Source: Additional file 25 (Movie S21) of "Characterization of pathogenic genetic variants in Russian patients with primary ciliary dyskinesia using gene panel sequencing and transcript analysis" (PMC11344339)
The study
The authors examine 21 Russian families diagnosed with primary ciliary dyskinesia (PCD), an inherited disorder of motile cilia, combining clinical examination, high-speed video microscopy of airway cells, gene-panel sequencing and transcript analysis.

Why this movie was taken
It is one of a series with one movie per proband. The cells are unstained human respiratory epithelial cells from PCD-#21 II1, a 13-year-old boy with a Kartagener syndrome phenotype and suspected PCD. They were collected by nasal brush, suspended in 37 °C saline and placed under a coverslip. Phase contrast, 40X objective; there are no fluorescent markers, so colours carry no label information. Recording was at 124 frames per second, and the authors analysed slow-motion files; the playback rate of this file is not stated. The methods describe top and lateral views of ciliary motion. The first and last frames show different fields, so the file may join several clips. No clock or scale bar is visible.

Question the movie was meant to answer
Are cilia present on these cells, and do they move? If so, with what stroke, frequency and coordination between neighbours?

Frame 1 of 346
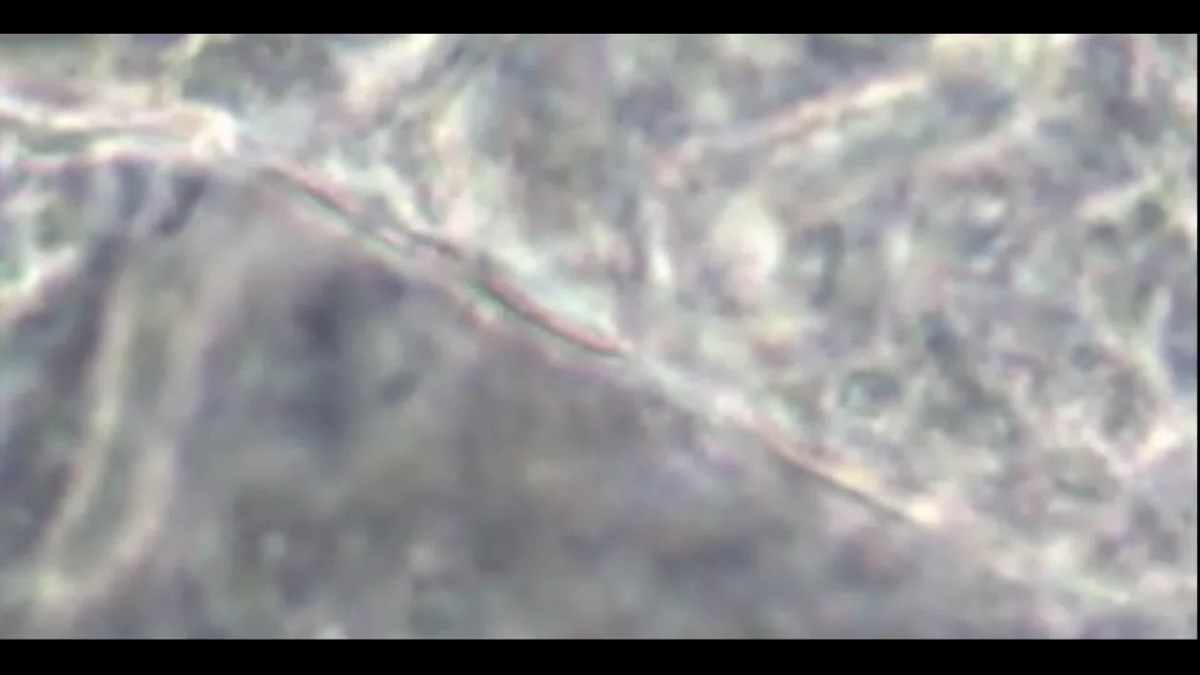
These are living airway epithelial cells brushed from the nose of a boy whose Kartagener phenotype (usually airway disease with reversed organ position) suggests that his motile cilia fail. In a healthy airway, each multiciliated cell carries a couple of hundred cilia on its apical surface. Dynein arms along each cilium's nine outer microtubule doublets burn ATP to slide them past one another, and the axoneme's links and regulators turn that sliding into a bend. A stiff, sweeping power stroke and a curled recovery stroke, about ten or more per second, are coordinated between neighbours as waves that carry mucus toward the throat. The movie tests whether this patient's cells have cilia and whether those cilia beat.

At this moment the cells lie in a crowded sheet or clump, with granular cytoplasm on one side of a long, sharp boundary. That boundary is probably a free cell edge, perhaps the apical surface, facing a hazier region. Short dark striations beside its upper end could be ciliary tufts, but I cannot resolve individual shafts, and a membrane fold or mucus would look similar in phase contrast. A still frame cannot distinguish beating from immotile cilia, so motility remains open.

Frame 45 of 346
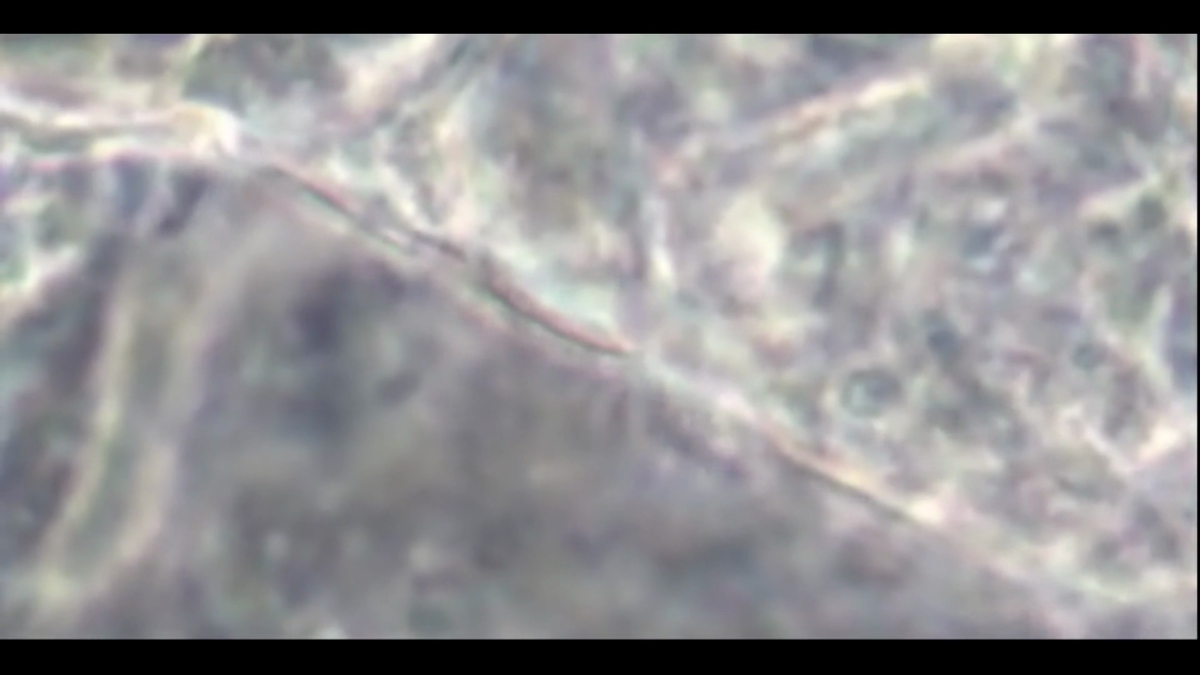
A small group of cilia is probably beating on this cell edge from the first frames, so at least some axonemes seem able to turn dynein-driven sliding into bends. Along one short stretch of the boundary, on its hazier side, dark streaks stand out from the edge, a band and hook extend farther along it, and both give way to small patches before the cycle restarts. It repeats about every 14 frames while the border and cytoplasm stay put, so active bending explains it far better than drift or passing mucus. This strengthens the reading of the boundary as an apical surface.

The rate would be about 9 beats per second if file frames were consecutive camera frames. Regular jumps in the motion suggest that some were skipped, which would bring it nearer 7.

The beating is strongest here but not confined here. A fainter fringe nearer the boundary's upper end flickers more slowly and less regularly, and weak rhythmic changes also appear beside the striations and near the boundary's lower end. The dark striations themselves hold their shape, so if they are cilia, they are immotile or nearly so. Whether the stroke is normal cannot be judged.

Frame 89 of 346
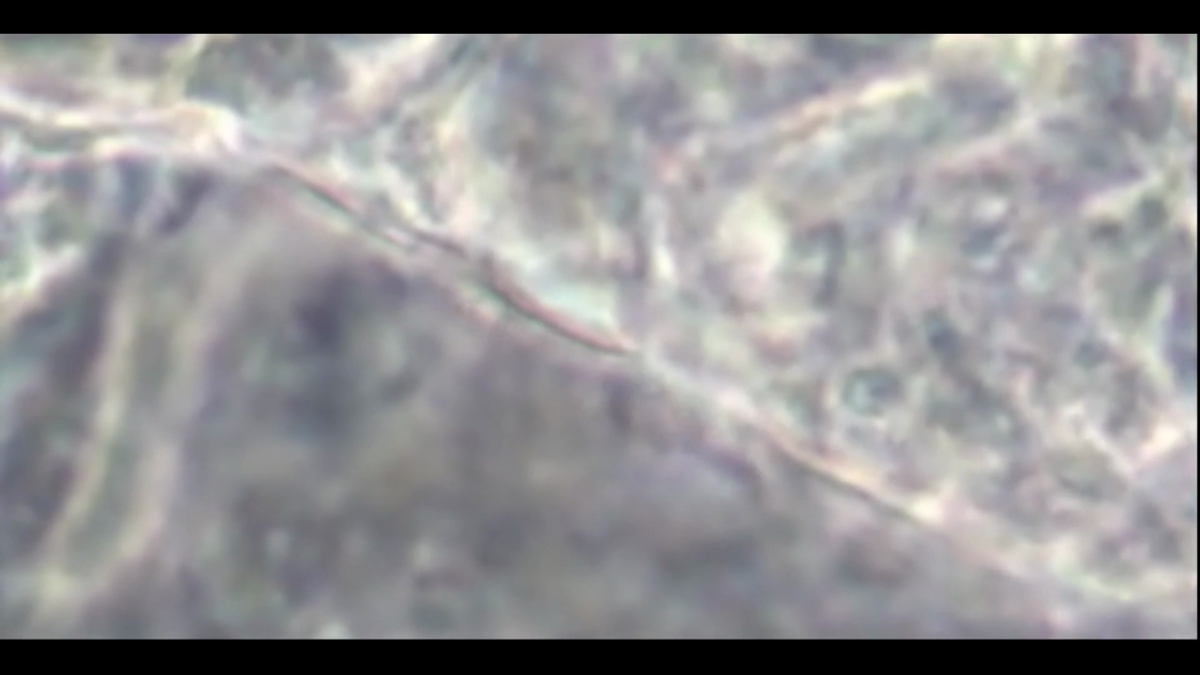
The same group of cilia keeps beating at the same tempo, about one cycle every 14 frames, so its axonemes are being driven steadily. A dark streak standing out from the edge fades, a band lies along the border, a long thin line arcs away and hooks at its far end, and then the streak returns. The hook, probably a bundle of cilia bent nearly parallel to the cell surface, recurs in several cycles. Such a regular repeat anchored in one place favours ATP-driven axonemal bending over drifting mucus, though I cannot trace one shaft from base to tip.

A second stretch, between this group and the upper striations, also moves, as faint dark spots and streaks that recur about every 18 frames. Its slower tempo suggests separate cilia beating out of step rather than the far reach of the first group.

The upper striations stay put, and I see no debris being carried along the edge. Groups so small and out of step would probably move little mucus. In other patients, beating cilia have been recorded even when dynein arms were missing (PMC3562218), so movement here does not rule PCD out.

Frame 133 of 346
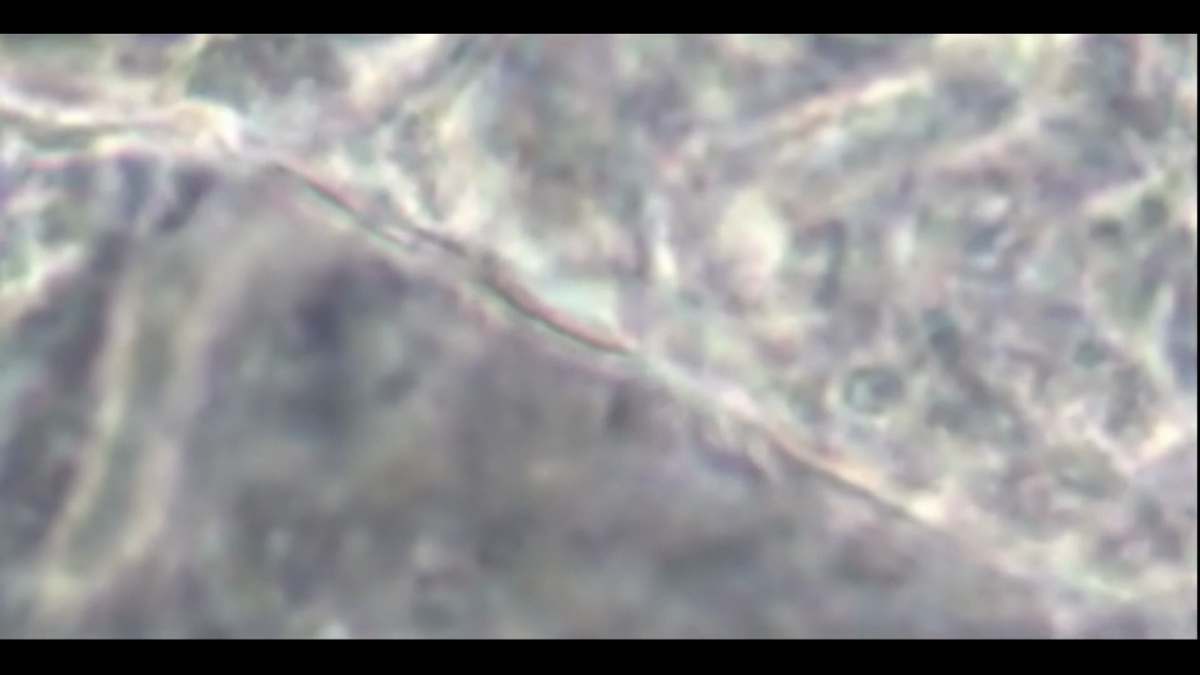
The same group of cilia keeps beating through a repeated sequence of postures, still about one cycle every 14 frames. A short dark streak stands out from the cell edge while a thin line farther along ends in a hook; then both fade and a slanting band lies close against the border before the streak and hook return. Streak and hook could be parts of one bent bundle or two neighbouring bundles.

This recurrence strengthens the case for dynein-driven bending, with enough ATP to sustain it. The hook's reach and curl vary slightly, so the cycles may not be identical, or bundles may shift in and out of focus. The curved far end suggests flexing rather than only stiff pivoting at the base, but no shaft can be followed through a stroke.

The stretch nearer the striations keeps its own slower rhythm: a dark spot and a short streak come and go there about every 16 frames. Unequal tempos would prevent the two groups from keeping a fixed phase, so they are probably not coupled in one wave. The upper striations still hold their shape.

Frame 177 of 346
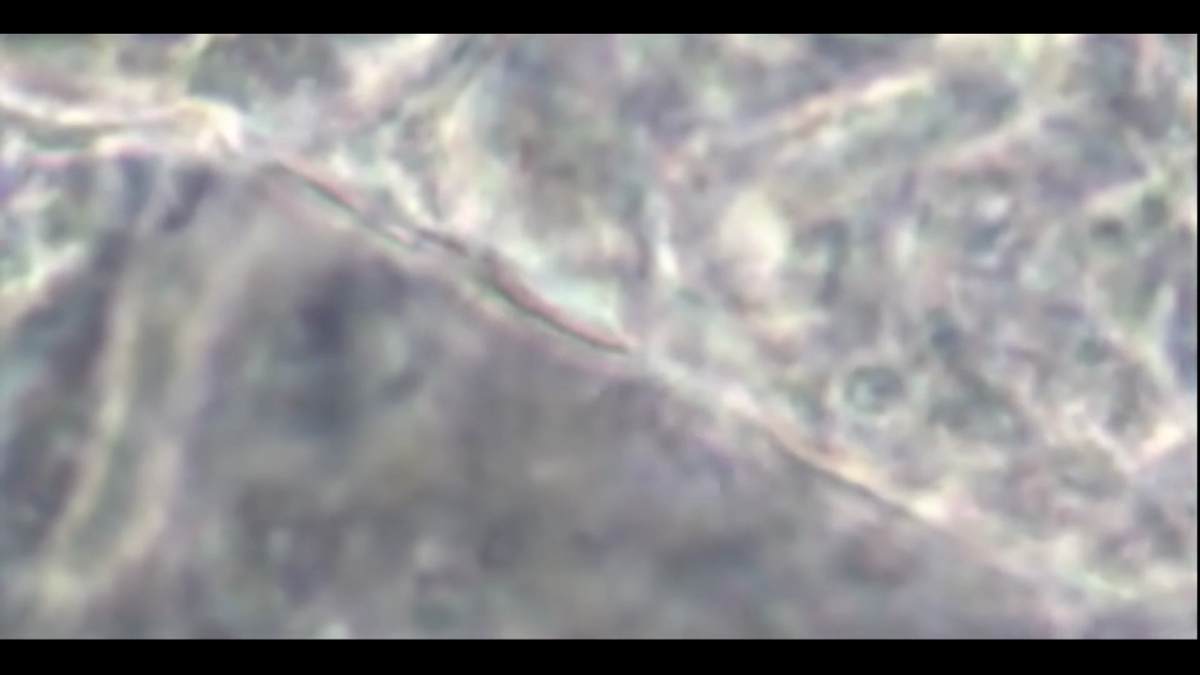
The same cilia keep moving, and their cycle now shows at several phases. The upright streak and hook give way to small dark patches, a slanting band with a dark tip then lies along the border, the band lengthens into a hook, and the sequence restarts. The 14-frame repeat is at its most regular so far, so the faint, diffuse fringe at the end is probably a passing phase of the beat rather than an arrest.

Dark spots farther up the edge, toward the still striations, come and go repeatedly, about every 17 frames. Because their tempo differs from the first group's, they are better explained as a neighbouring bundle with its own beat than as the same cilia swinging that way. Two bundles with different tempos drift in and out of step, so no travelling wave joins them.

The upper striations remain still. The regular returning sequence favours dynein-driven bending, but the direction of the power stroke stays unresolved, because no single shaft can be followed.

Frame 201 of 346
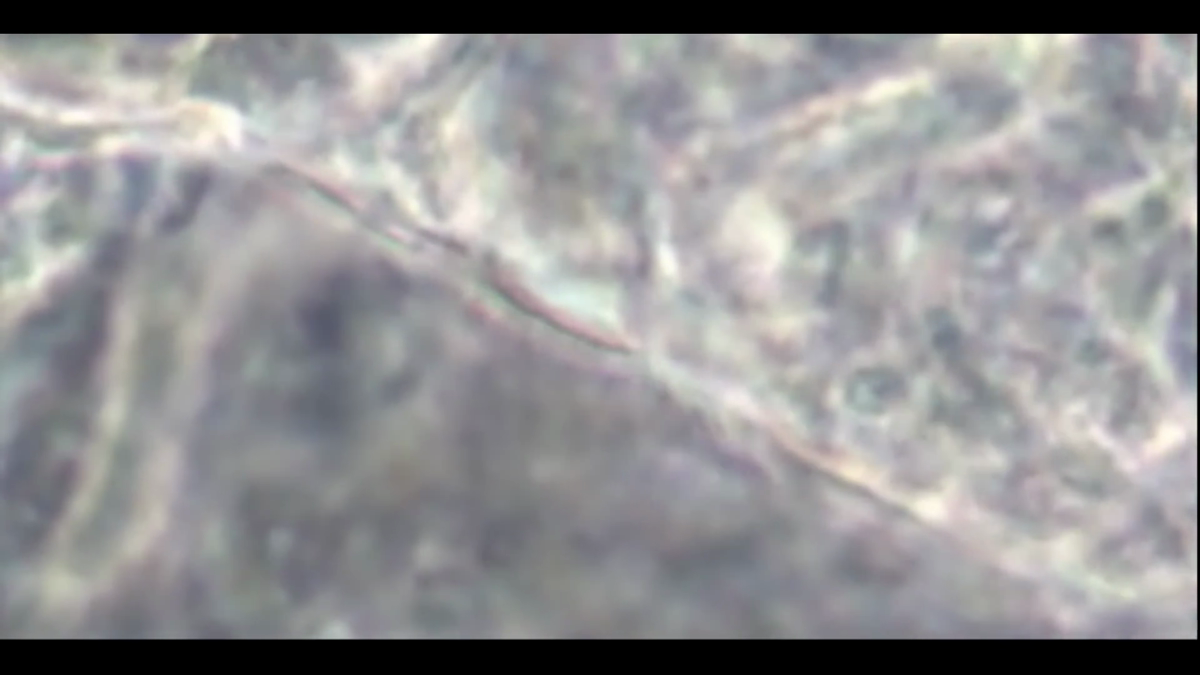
The cilia are still beating, so the faint fringe that ended the last interval was a passing phase, not an arrest. Small dark patches return beside the border, followed by a slanting band with a dark tip. The band becomes wavy and hooked, then an upright streak stands out from the edge, and finally the slanting band returns. These intermediate shapes suggest that the axonemes bend along their length, as dynein-driven sliding would produce, rather than only pivoting at the base.

The dark spot farther up the edge also reappears, this time alongside the upright streak. The two coincide only because their rhythms, about 17 and 14 frames, have drifted into step; the spot probably belongs to a neighbouring bundle, and the coincidence is no sign of a wave.

The main group's cycle is still 14 frames. That is about 9 beats per second if each file frame is one camera frame, or about 7 if camera frames were skipped, as the regular jumps in motion suggest. Neighbouring frames join into a continuous cycle, so a much faster hidden beat is unlikely. The upper striations remain still.

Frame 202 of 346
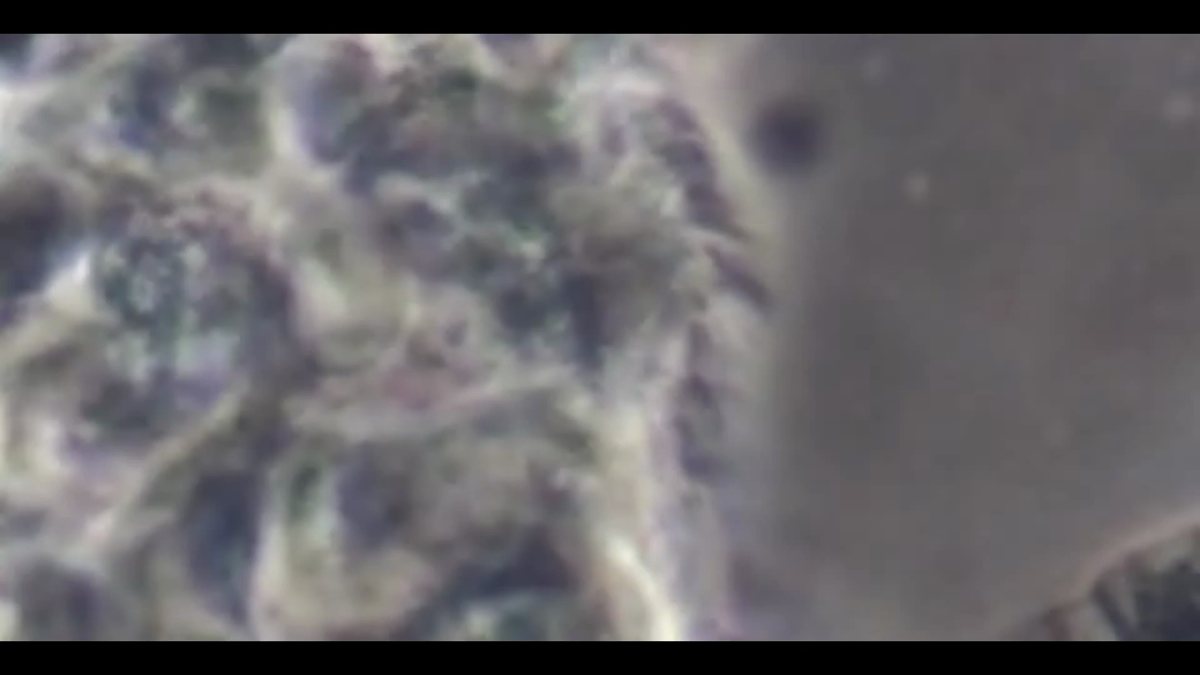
The movie has cut to another group of this boy's airway cells, so the abrupt change is not something the cells did. This field gives a clearer side view: packed, granular cells end at a free border facing open saline, and short, dark, tapering projections line much of that border. They are most likely cilia, many leaning the same way and some gathered into tufts. If so, these cells have assembled cilia and docked them at the apical surface, which argues against a general failure to make cilia and leaves defective motility as the more likely problem. Axonemes lacking dynein arms can still grow to a normal-looking length.

A shared lean might reflect aligned basal bodies, a common stroke phase, or immotile cilia resting together; one view cannot separate these. A second fragment across the saline has a striated edge, possibly also ciliated. The earlier patch's motion and tentative frequency cannot be carried over to these cells.

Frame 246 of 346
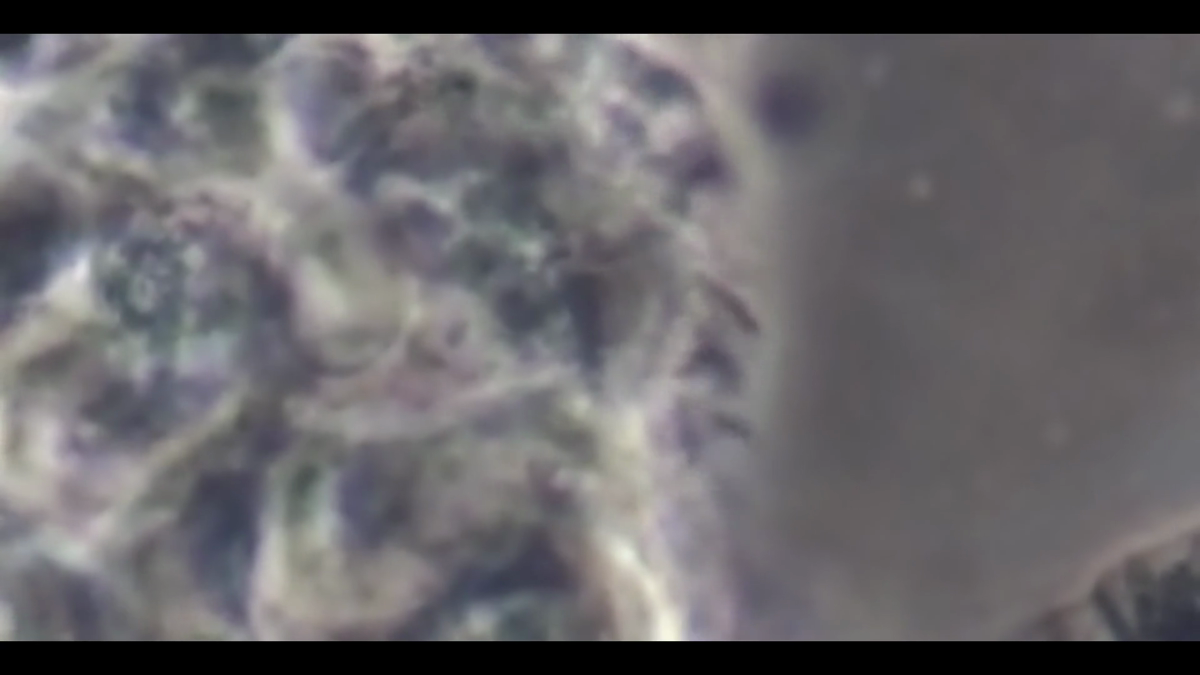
The cilia on this border are beating, and over a much longer stretch than in the first field, so several neighbouring groups have motors working well enough to bend axonemes. Tufts at the upper and middle border keep changing lean and shape while most of the cell bodies behind them stay still, which rules out a shared immobile lean. A total, uniform loss of dynein function looks unlikely, although beating cilia have been recorded in patients whose dynein arms were missing (PMC3562218).

The activity appears to travel. A dark front of leaning cilia starts in the middle of the border and reaches the upper tufts some 15 to 20 frames later, so neighbouring tufts differ in phase in an ordered way, as in a metachronal wave.

A given arrangement of the middle tufts returns about every 24 frames. A dark body near the border is rocked faster, every 12 to 15 frames, probably by the flow the cilia make: it jumps toward the lower border in about 5 frames and creeps back in about 8. It stays near the border and may be tethered, so it cannot measure transport. The amplitude of single cilia remains unresolved, and some PCD variants alter amplitude without stopping beating.

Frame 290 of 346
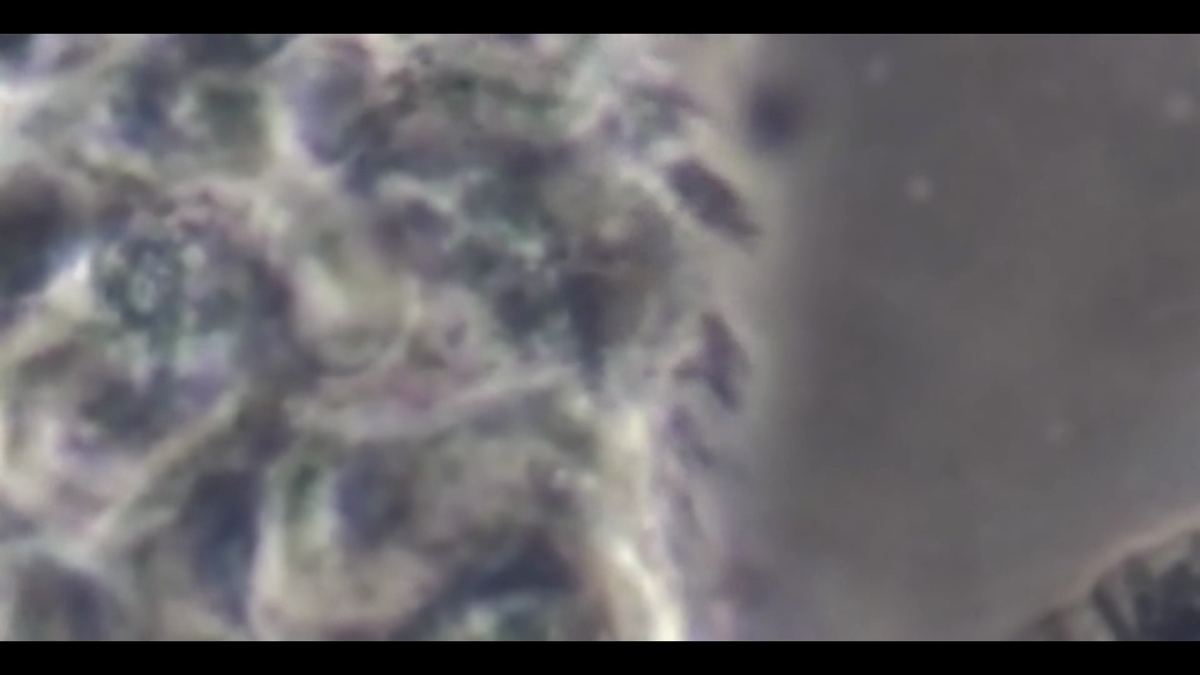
The cilia along this border are still beating, and one upper tuft shows that its axonemes bend along their length. It alternates between a compact, blunt bundle and a longer one, at one point arching in a smooth curve with its tip toward the saline. Uneven dynein-driven sliding along the shaft would produce that curve; pivoting at the base alone would not. Lower on the border, cilia appear as fine parallel shafts, a hooked bundle, a straight slanting one and finally a spiky tuft.

The upper tuft's postures return about every 27 frames. The dark body rocks every 13 to 14 frames with strong and weak swings alternating, so its full pattern also takes 27. The shared repeat strengthens the idea that ciliary flow moves it, with two pushes per pattern, perhaps from two groups of cilia or from strong and weak beats of one. Two pushes in 27 frames is about 9 per second if these are consecutive camera frames, or 7 allowing for skipped ones. The body makes no steady progress.

Dark fronts still pass from the middle border up to this tuft, so a metachronal order is probable. The striated edge across the saline looks still, so any cilia there may be immotile.

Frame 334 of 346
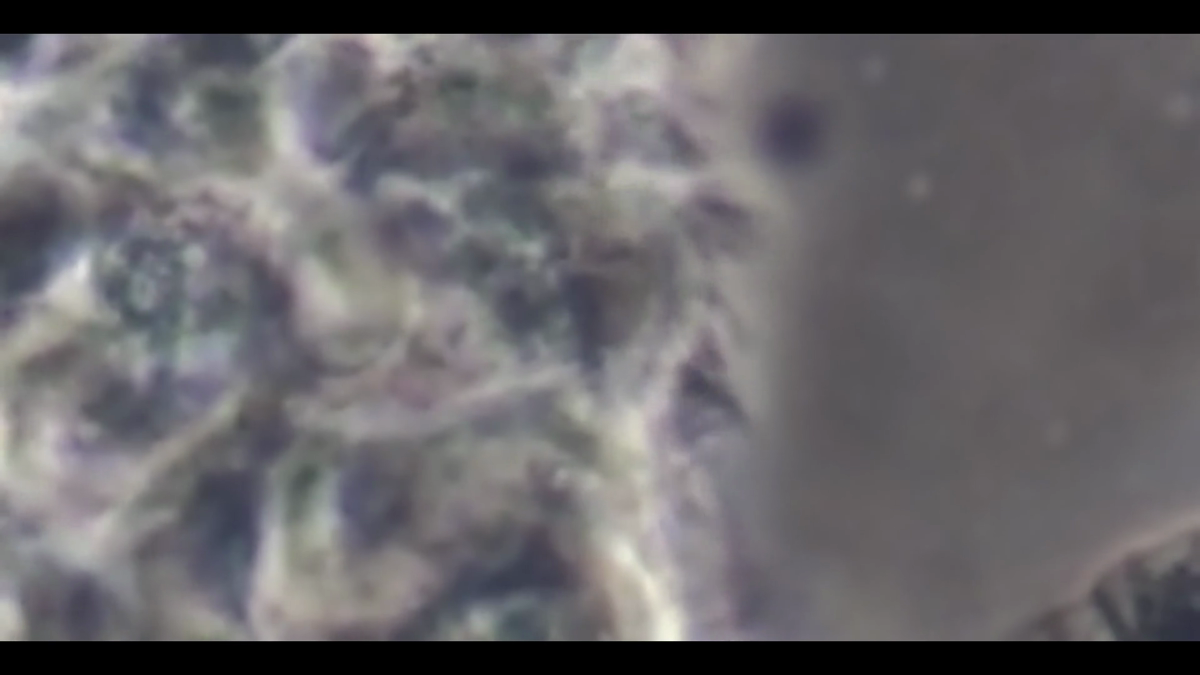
The cilia on this border keep beating and show no sign of stopping, so their axonemes still have ATP and working motors. The upper tuft goes from a slanting bundle to scattered dark tips, then to a compact, rounded clump and a fainter slant. Rounding probably means shafts bunch together or point partly toward the viewer. Below it, fine separate shafts repeatedly fan toward the saline. Lower still, cilia briefly lie in a long line along the border before regathering as a pointed tuft, probably deeply bent at that phase.

The dark body still rocks without travelling away, reaching its lowest point every 13 to 14 frames, with a large swing followed by a smaller one. Cilia on the lowest part of the border also repeat about every 13 frames, whereas the upper and middle tufts repeat every 24 to 27. The common beat is therefore probably the 13-frame one, with the slower repeat a doubled pattern of the upper tufts.

Dark fronts again run from the middle border toward the upper tuft, and the striated edge opposite stays still. Motility and some ordered phase are clear, but a normal stroke and effective clearance are not shown.

